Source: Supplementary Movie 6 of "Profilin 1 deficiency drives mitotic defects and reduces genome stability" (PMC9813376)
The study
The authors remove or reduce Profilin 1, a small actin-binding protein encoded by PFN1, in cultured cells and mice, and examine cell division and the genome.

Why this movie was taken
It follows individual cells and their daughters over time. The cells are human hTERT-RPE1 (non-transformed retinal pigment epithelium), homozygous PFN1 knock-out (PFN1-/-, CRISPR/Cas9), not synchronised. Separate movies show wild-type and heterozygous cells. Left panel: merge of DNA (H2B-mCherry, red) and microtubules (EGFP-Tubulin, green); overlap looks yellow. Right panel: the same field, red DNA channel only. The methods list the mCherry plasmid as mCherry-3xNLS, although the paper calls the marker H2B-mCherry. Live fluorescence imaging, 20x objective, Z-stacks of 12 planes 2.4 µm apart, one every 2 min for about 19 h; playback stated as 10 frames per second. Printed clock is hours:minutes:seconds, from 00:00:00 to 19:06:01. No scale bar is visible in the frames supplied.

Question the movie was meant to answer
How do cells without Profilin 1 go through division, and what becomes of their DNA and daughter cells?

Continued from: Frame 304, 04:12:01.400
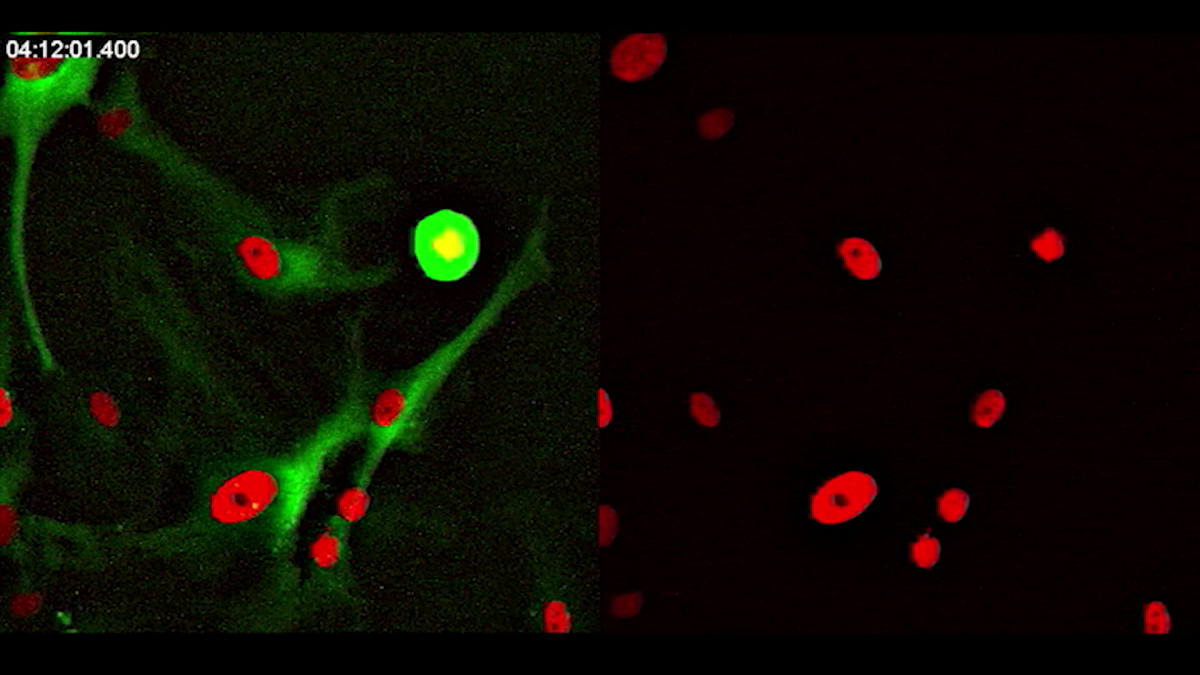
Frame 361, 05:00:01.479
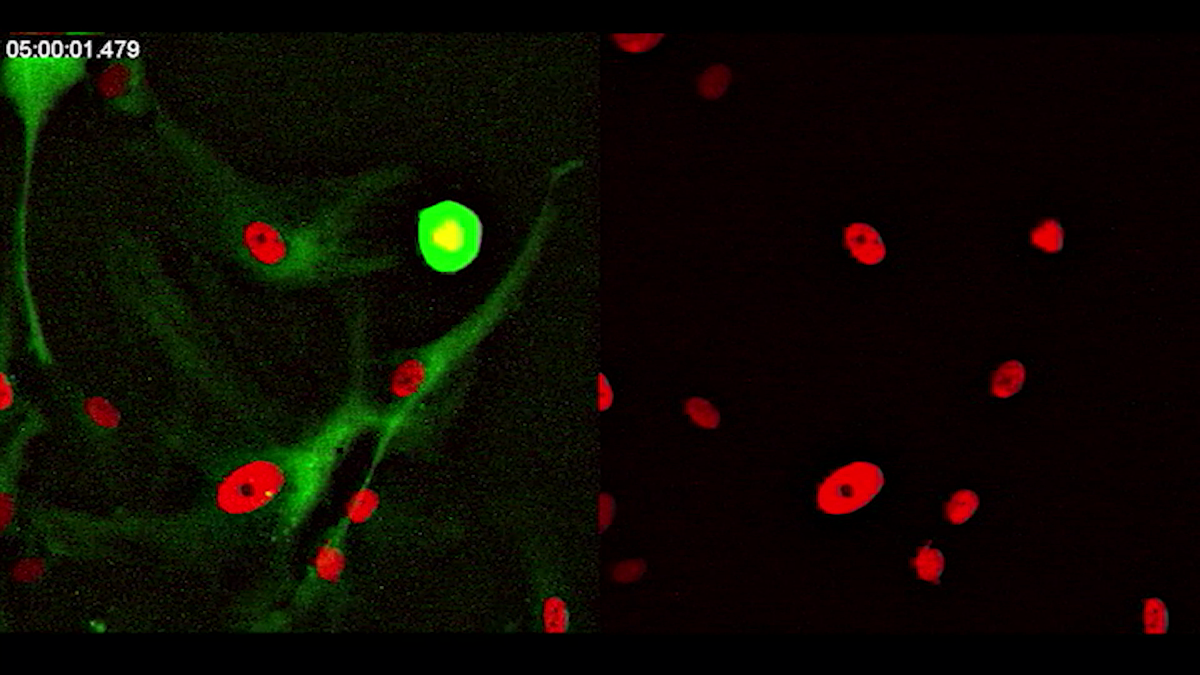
The narrow interphase neighbour moves away from the sister nuclei: its nucleus advances along the leading process, the far tip extends, and the tubulin-rich rear thins to a thread. The front probably pulls the cell forward while the rear adhesion releases slowly. The tubulin-bright cell's nucleus likewise moves on while its tail tip barely shifts, so persistent rear attachment recurs here, though without wild-type cells it cannot be tied to Profilin 1 loss.

The thread reaches the upper sister nucleus, which becomes more elongated along it by 5:00. Traction through a shared or overlapping process could deform it, though rotation is possible. The sisters move slightly further apart, but tubulin still lies between them, leaving one cytoplasm or tethered daughters unresolved. The lower nucleus keeps the point inherited from the bridge and also looks irregular elsewhere, so its envelope is probably deformed in more than one place.

The second mitotic cell remains arrested at least 250 min after condensation: its compact DNA changes outline without splitting, and its body neither furrows nor fragments.

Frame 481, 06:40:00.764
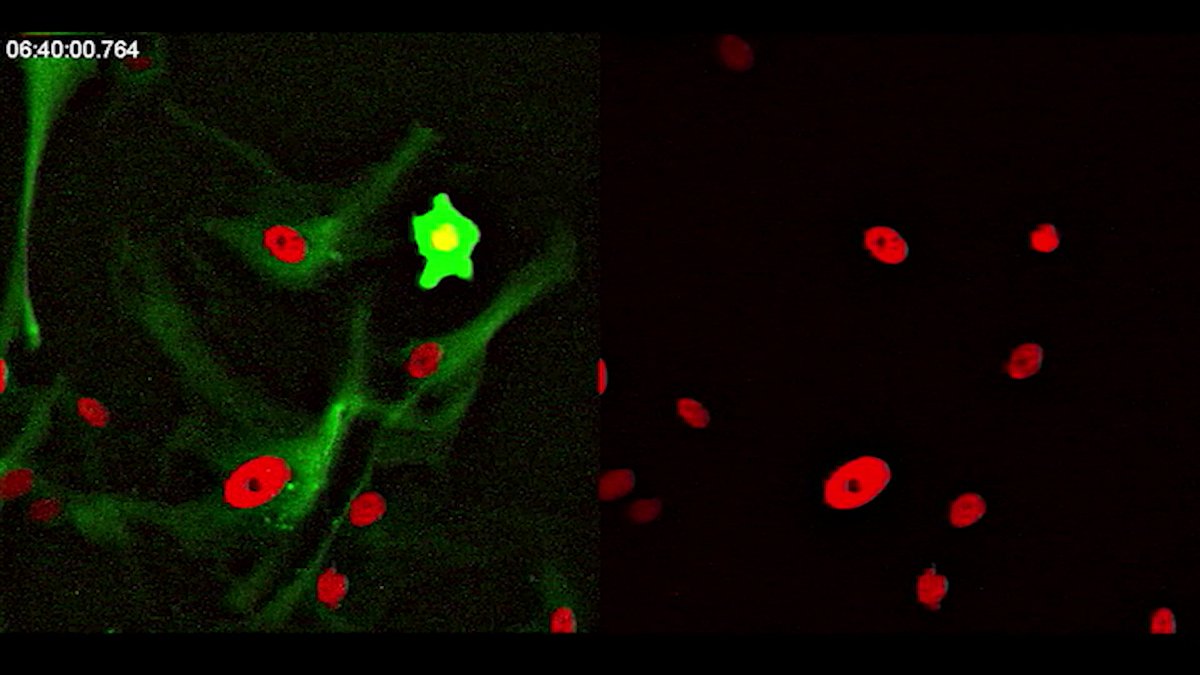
The second mitotic cell is losing its rounded state without visibly separating its chromosomes. It stays nearly round through about 5:32, grows slight corners by 5:50–6:22, then extends several blunt protrusions by 6:40. Its DNA remains one mass, at least 350 min after condensation, and has become smaller and more compact. The protrusions could mean mitotic exit without division (slippage), with the cortex relaxing and the cell starting to respread, or early apoptotic blebbing. The lack of nuclear enlargement argues against completed slippage, while shrinking DNA makes death more plausible than before; fragmentation or decondensation would settle it.

The narrow neighbour broadens its far tip and spreads a thin side sheet, in which gaps open, so its migration gives way to wider spreading.

The sister nuclei move further apart as the lower one shifts away, keeping its irregular outline. The upper becomes rounder while the thread thins beside it, consistent with eased traction. Neither change proves separate daughters.

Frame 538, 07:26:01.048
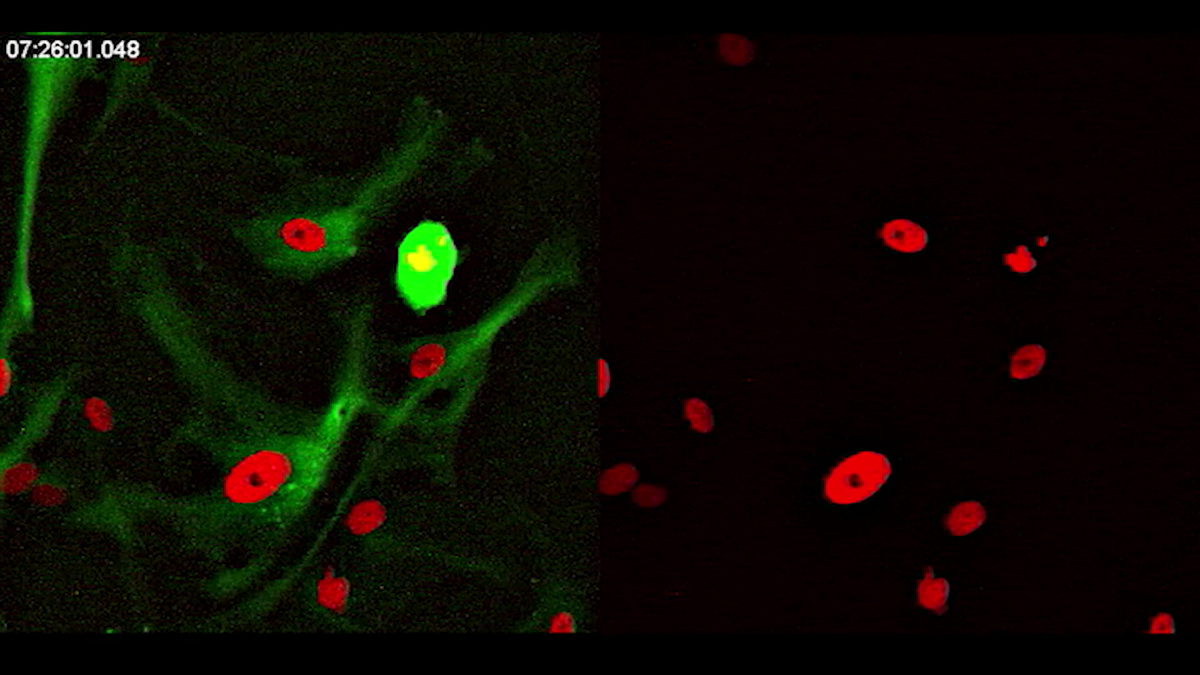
The arrested second cell throws out large surface lobes, and part of its chromatin separates from the main mass, though not as a normal anaphase. From about 6:44 to 7:04 rounded lobes joined by narrow necks bulge out, and by 7:12–7:26 these have merged into one smooth oval. Cortical contraction probably squeezed cytoplasm through weak cortex before it flowed back; if so, considerable contractility remains without Profilin 1.

The chromatin is drawn out while the lobes are forming: a narrow projection leaves the main mass at about 6:46, looks like a distinct rod by 6:50–6:54, and lies clearly apart from about 7:12. The main mass turns ragged and stays condensed. Slippage or a failed, multipolar exit could leave that piece as a micronucleus. Apoptosis would also produce blebs and DNA fragments, but reabsorption of the lobes makes completed death less likely. Decondensation and respreading would favour exit; further fragmentation would favour death.

The lower sister nucleus's point thickens into a small bud facing its sister. Because it began as the bridge tail, bridge DNA is probably held in this bud.

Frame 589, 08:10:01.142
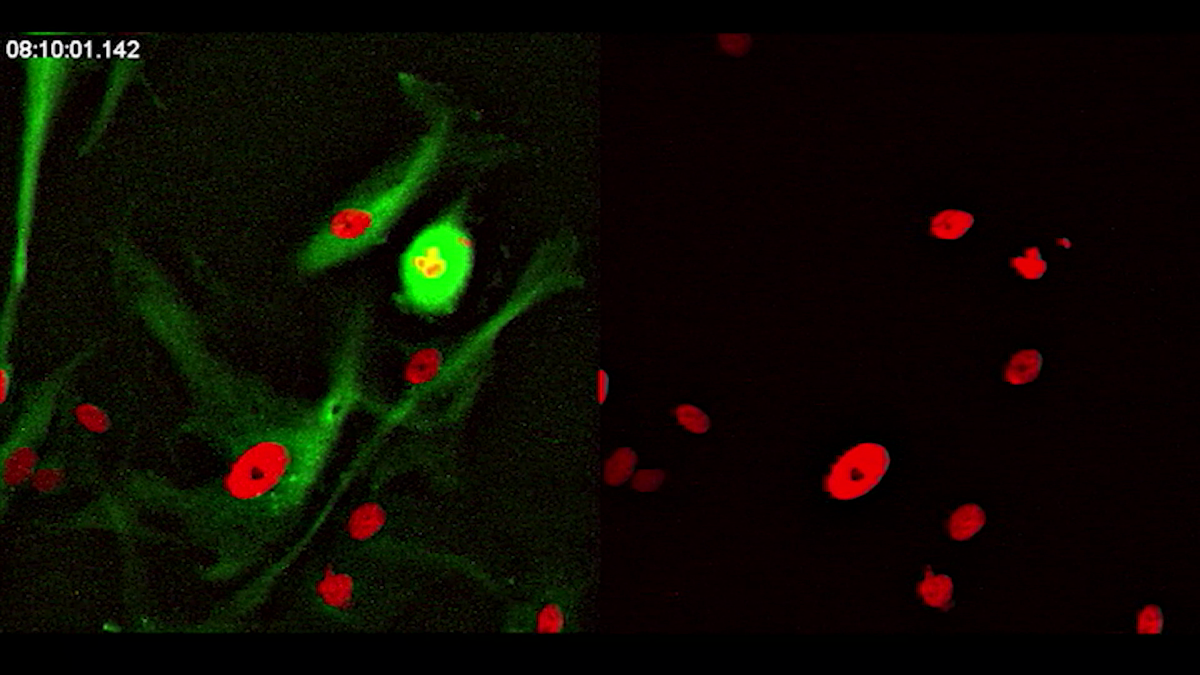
The arrested second cell is probably leaving mitosis without dividing, at least 440 min after its chromosomes first condensed. Its smooth oval grows tapered ends and fine edge projections by 7:42–7:54, then broadens with soft, uneven margins by 8:10. These changes suggest a relaxing cortex and renewed adhesion. No furrow forms, and the large lobes do not return.

From about 8:02, tubulin overlaps the main DNA mass less strongly. Microtubules could be excluded by a re-forming nuclear envelope, or the cell may simply be flattening. The main mass stays lobed, but its outline enlarges by about a quarter, either as chromatin loosens or as the cell flattens. The detached piece persists near the cell margin, probably as a future micronucleus. With no further fragmentation, slippage now looks likelier than death, but a smooth nucleus that goes on enlarging is still needed to confirm it.

The adjacent interphase cell draws its broad rear sheet into a taper as its nucleus advances along the leading process, so it migrates. The lower sister nucleus keeps its bud, so that defect is persistent.

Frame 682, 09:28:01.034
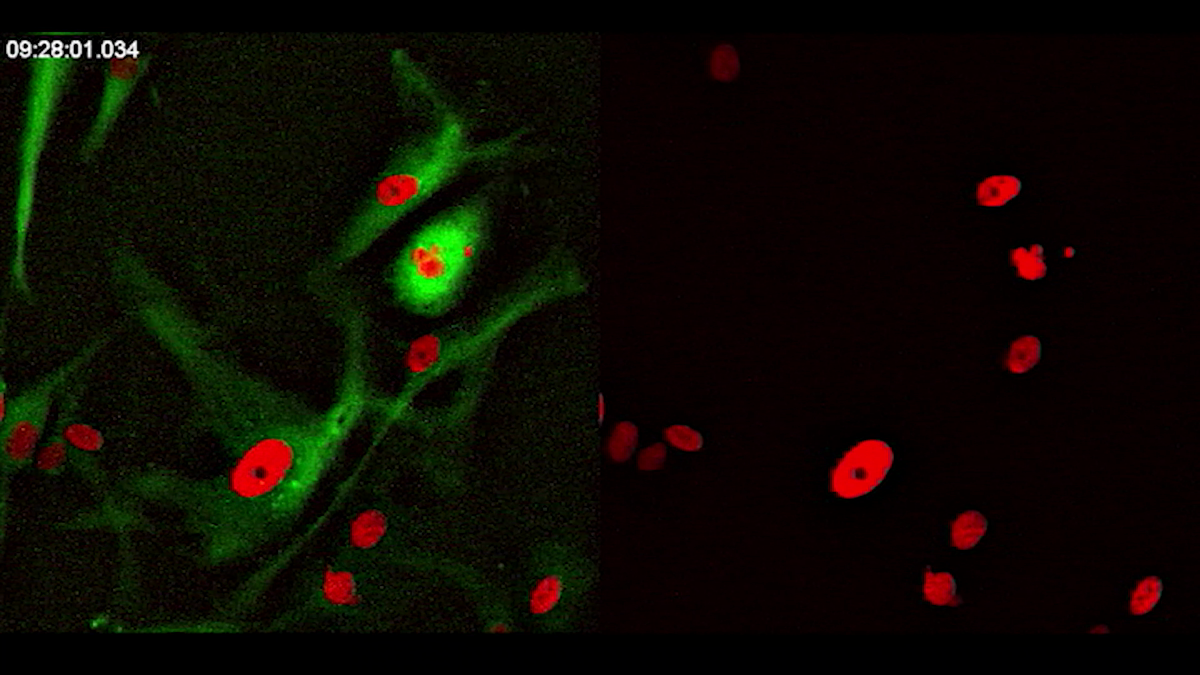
The arrested cell now looks like it has slipped out of mitosis undivided, with its chromatin packaged in pieces. Its body changes little until about 8:34. From 8:48 to 9:28 its edges soften, the small projections on its lower edge smooth away, and its tubulin signal weakens while neighbours' stays similar, as expected if a rounded cell flattens.

Tubulin over the DNA drops most clearly from about 8:50, and the chromatin resolves into several rounded, smooth-edged lobes. Nuclear envelope has probably re-formed around poorly gathered chromosome groups, excluding microtubules and giving a multilobed nucleus. The detached piece persists as a separate round body within the cell, so it is probably a micronucleus. The main mass's outline grows by about a fifth and is now larger than it was during the arrest, so decondensation has probably begun, although flattening could contribute. Slow apoptosis, which should shrink the chromatin, becomes less likely.

The adjacent cell keeps migrating, its nucleus advancing ahead of a tapered rear. The lower sister nucleus's bud shortens to a small point, and a second, dimmer lobe stands out on its far side, so this nucleus is misshapen in more than one place.

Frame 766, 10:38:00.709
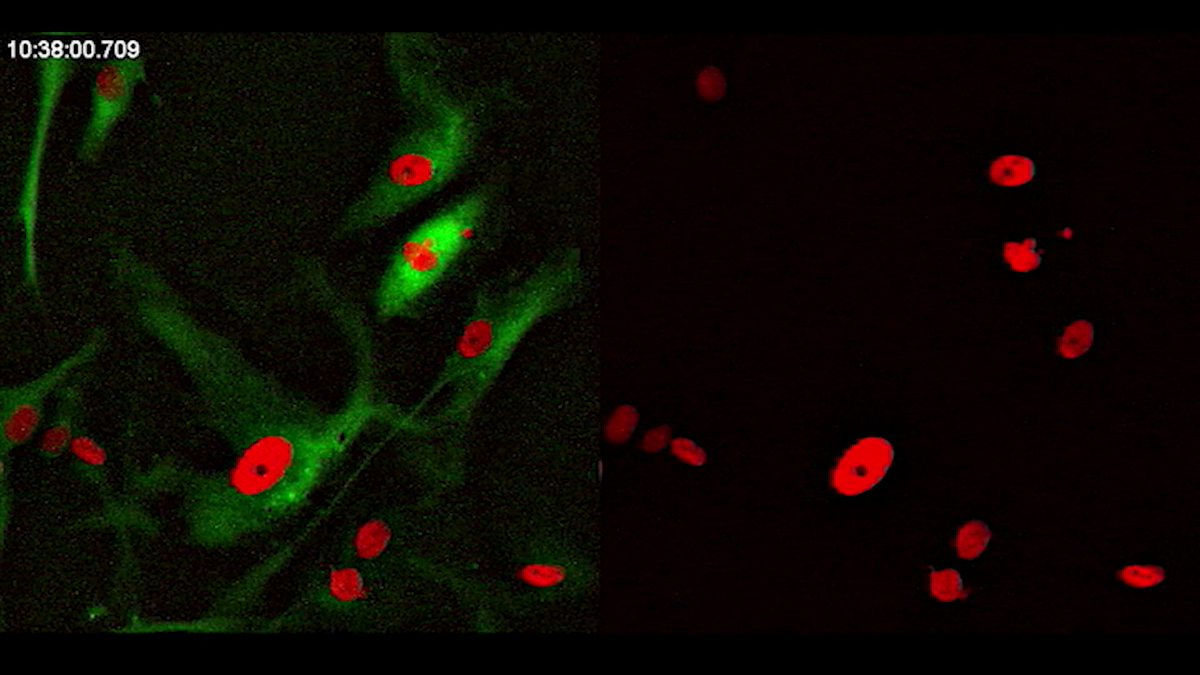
The slipped cell is re-establishing an interphase-like, elongated shape, which favours mitotic exit over death. Its upper end draws out first, by 9:40–9:50. The lower end then extends from about 10:02, and by 10:38 the oval has become a slender spindle with a blunt foot. New adhesions at both ends, with microtubules lining up between them, would produce this; a dying cell would more likely shrink or bleb.

The chromatin stays as joined, rounded lobes, and the detached piece persists beside the narrowed body, close to its margin. That fits a multilobed nucleus plus a micronucleus in one undivided cell, so the genome was probably doubled and partly mispackaged. The earlier enlargement of the lobes levels off here, perhaps because nuclear import or decondensation is poor.

The adjacent cell migrates faster: its front fans out as its rear thins to a thread, and its nucleus narrows around 9:50–10:02, then rounds again, probably as squeezing eases. The lower sister nucleus remains irregular.

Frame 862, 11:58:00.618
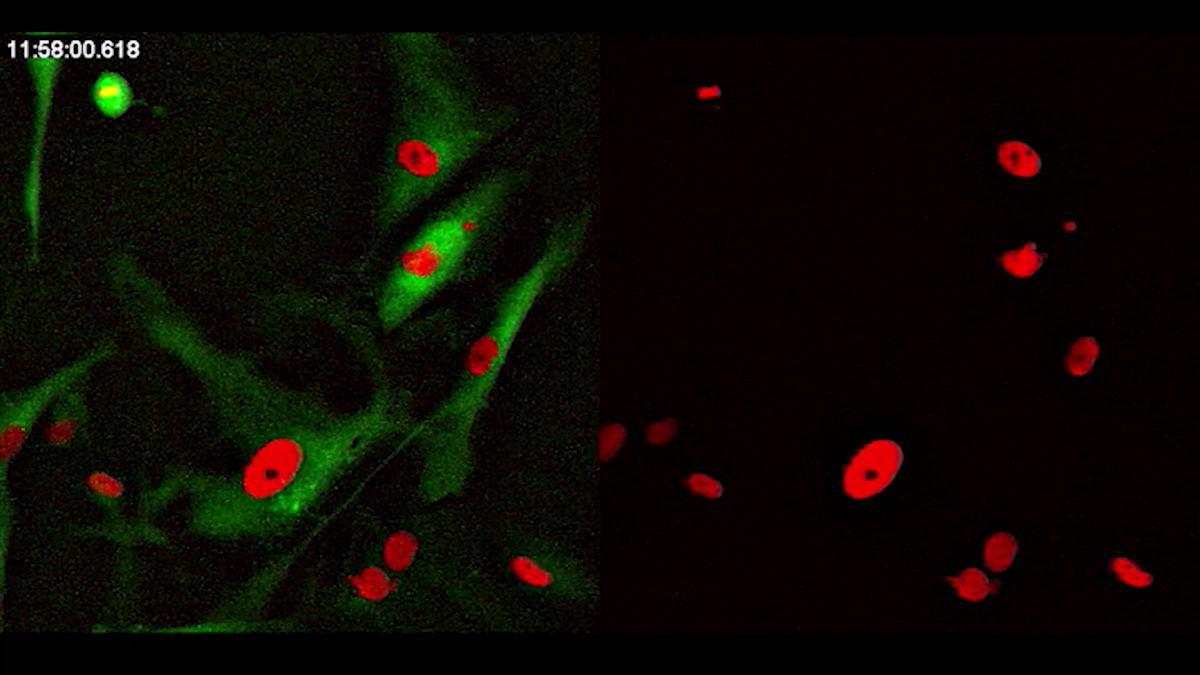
A third cell enters mitosis and does most of what the second could not: it rounds within about half an hour and brings nearly all its chromosomes to a plate. Its nucleus is still oval at 11:18 as the body narrows. By 11:22–11:30 the DNA is compact and overlaps dense tubulin, and by 11:58 it forms a tight bar across an almost round cell, probably a metaphase plate seen edge-on. Cells without Profilin 1 can therefore round and congress most chromosomes, so the second cell's slow rounding and long arrest are not inevitable.

Alignment is incomplete, however. From about 11:38 a small, faint piece of DNA lies off the plate on one side only, and it is still there at 11:58. It is probably one or a few misaligned chromosomes, which would keep the spindle checkpoint on; anaphase has not begun.

The slipped cell keeps its elongated, interphase-like shape, extends its upper end and loses tubulin brightness as it probably flattens. Its chromatin lobes become less distinct but do not form a smooth nucleus, while the probable micronucleus persists.

The interphase cell below it extends a broad sheet at its rear and its nucleus shifts back slightly, so its forward migration has paused or reversed. The lower sister nucleus has turned, so its thin point no longer faces its sister, and it keeps the dimmer lobe on its other side.

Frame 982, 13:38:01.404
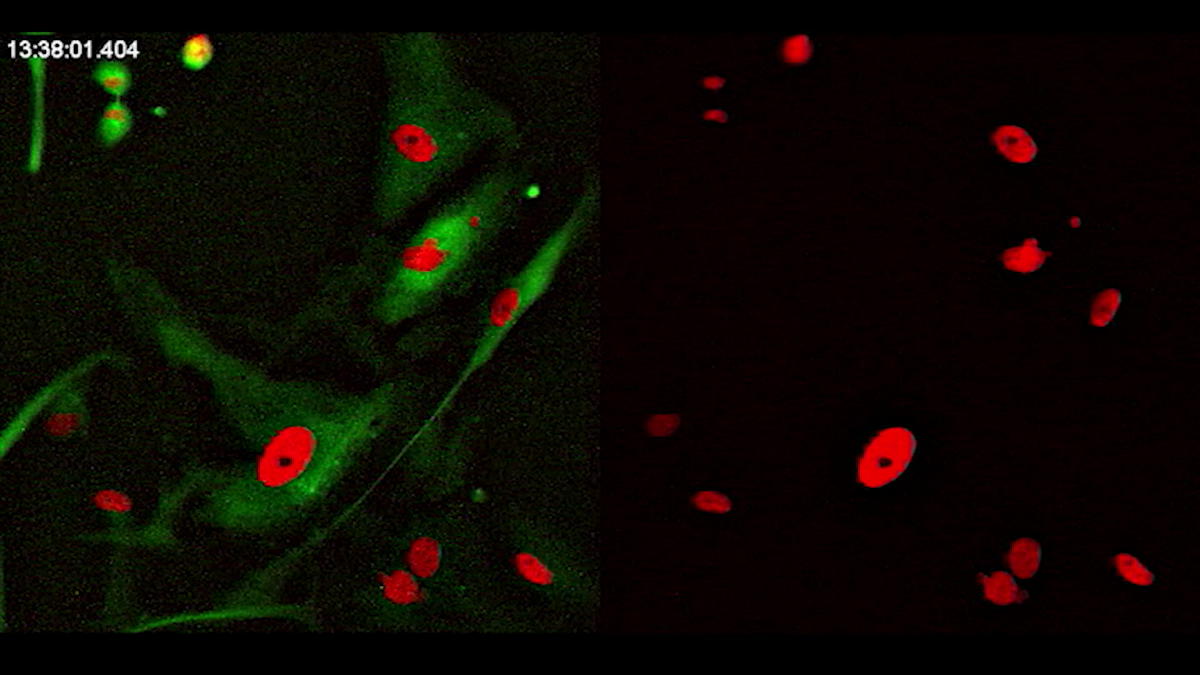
The third cell divides after a wait that ends once its stray DNA reaches the plate. The off-plate piece stays on one side of the metaphase plate until about 12:34, merges with it between 12:38 and 12:48, and anaphase follows: the plate thickens at 12:58 and has split by 13:00–13:02. This order is what a checkpoint held on by misaligned chromosomes would give. Anaphase came about 95 min after condensation was first seen, whereas four divisions in the companion wild-type movie took roughly 20–30 min.

The cell is furrowed between two DNA masses by 13:04. The furrow narrows to a thin neck by 13:20, and at 13:38 two rounded daughters remain joined by a slender tubulin-containing link, probably the midbody bridge. No chromatin strand is visible between them, unlike in the first division, though a thin one could be missed and abscission is not yet shown. Profilin 1 loss therefore still permits segregation and rapid ingression.

A bright rounded cell comes in from the field edge between 13:34 and 13:38, so it is probably detached and drifting rather than entering mitosis here.

The slipped cell keeps its lobed nucleus and probable micronucleus. The migrating cell below it resumes its advance after about 12:48, drawing its rear sheet into a thread, so its earlier reversal was only a pause. The first pair of sister nuclei still travel together.

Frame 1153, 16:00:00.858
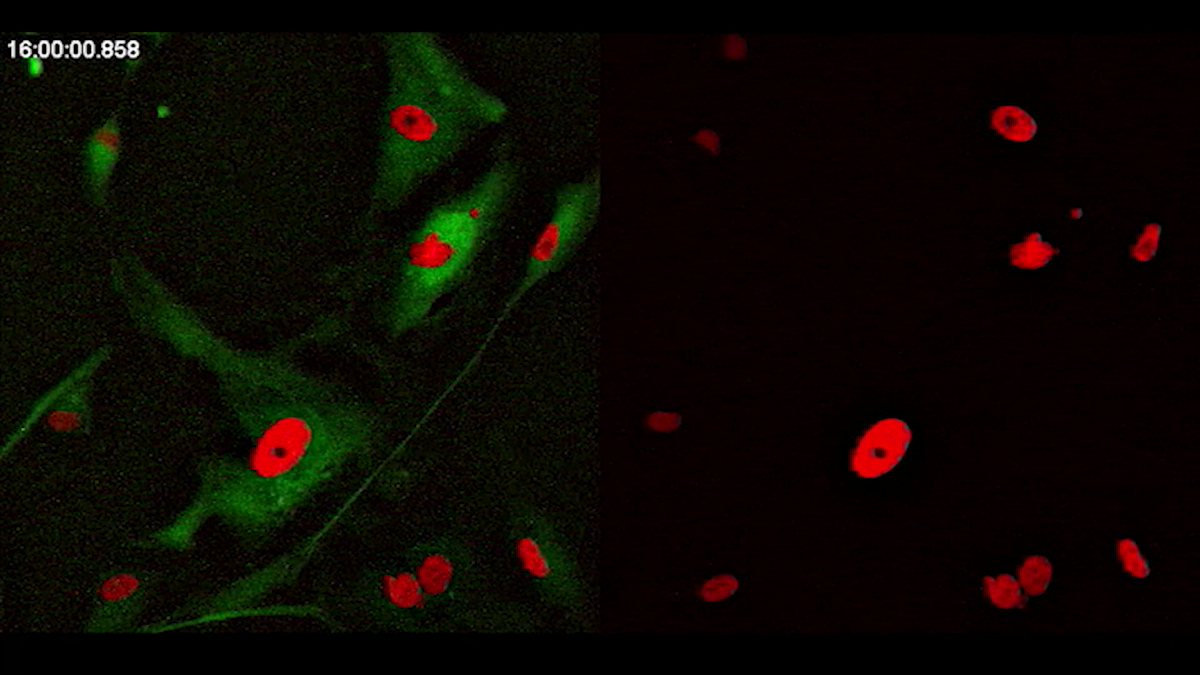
The third cell's daughters complete a near-normal mitotic exit and move apart. Their nuclei grow larger and dimmer as chromatin decondenses, and the cells re-elongate from about 14:24. The tubulin-containing link between them stretches and thins but can still be followed until about 15:50. By 16:00 nuclear spacing has roughly tripled and no clear link remains. Abscission is probable, but a fine bridge could be missed and the upper daughter is at the field edge. The lower daughter's nucleus is slightly pointed.

The first sister nuclei, by contrast, are touching again almost 16 h after anaphase, strengthening the binucleate reading. Outcomes therefore vary among cells that all lack Profilin 1.

The slipped cell keeps its lobed nucleus and probable micronucleus, so this mispackaging is stable and slow death is less likely. The very large nucleus never enters mitosis, making a simple late-cell-cycle explanation weaker and extra DNA or arrest likelier.

The migrating cell's nucleus advances while its tail stretches into a long thread, consistent with slow rear release. The bright rounded cell is carried right across the field over the attached cells by 13:54 and is gone by 13:58, so it was floating and tells us nothing about mitosis here.

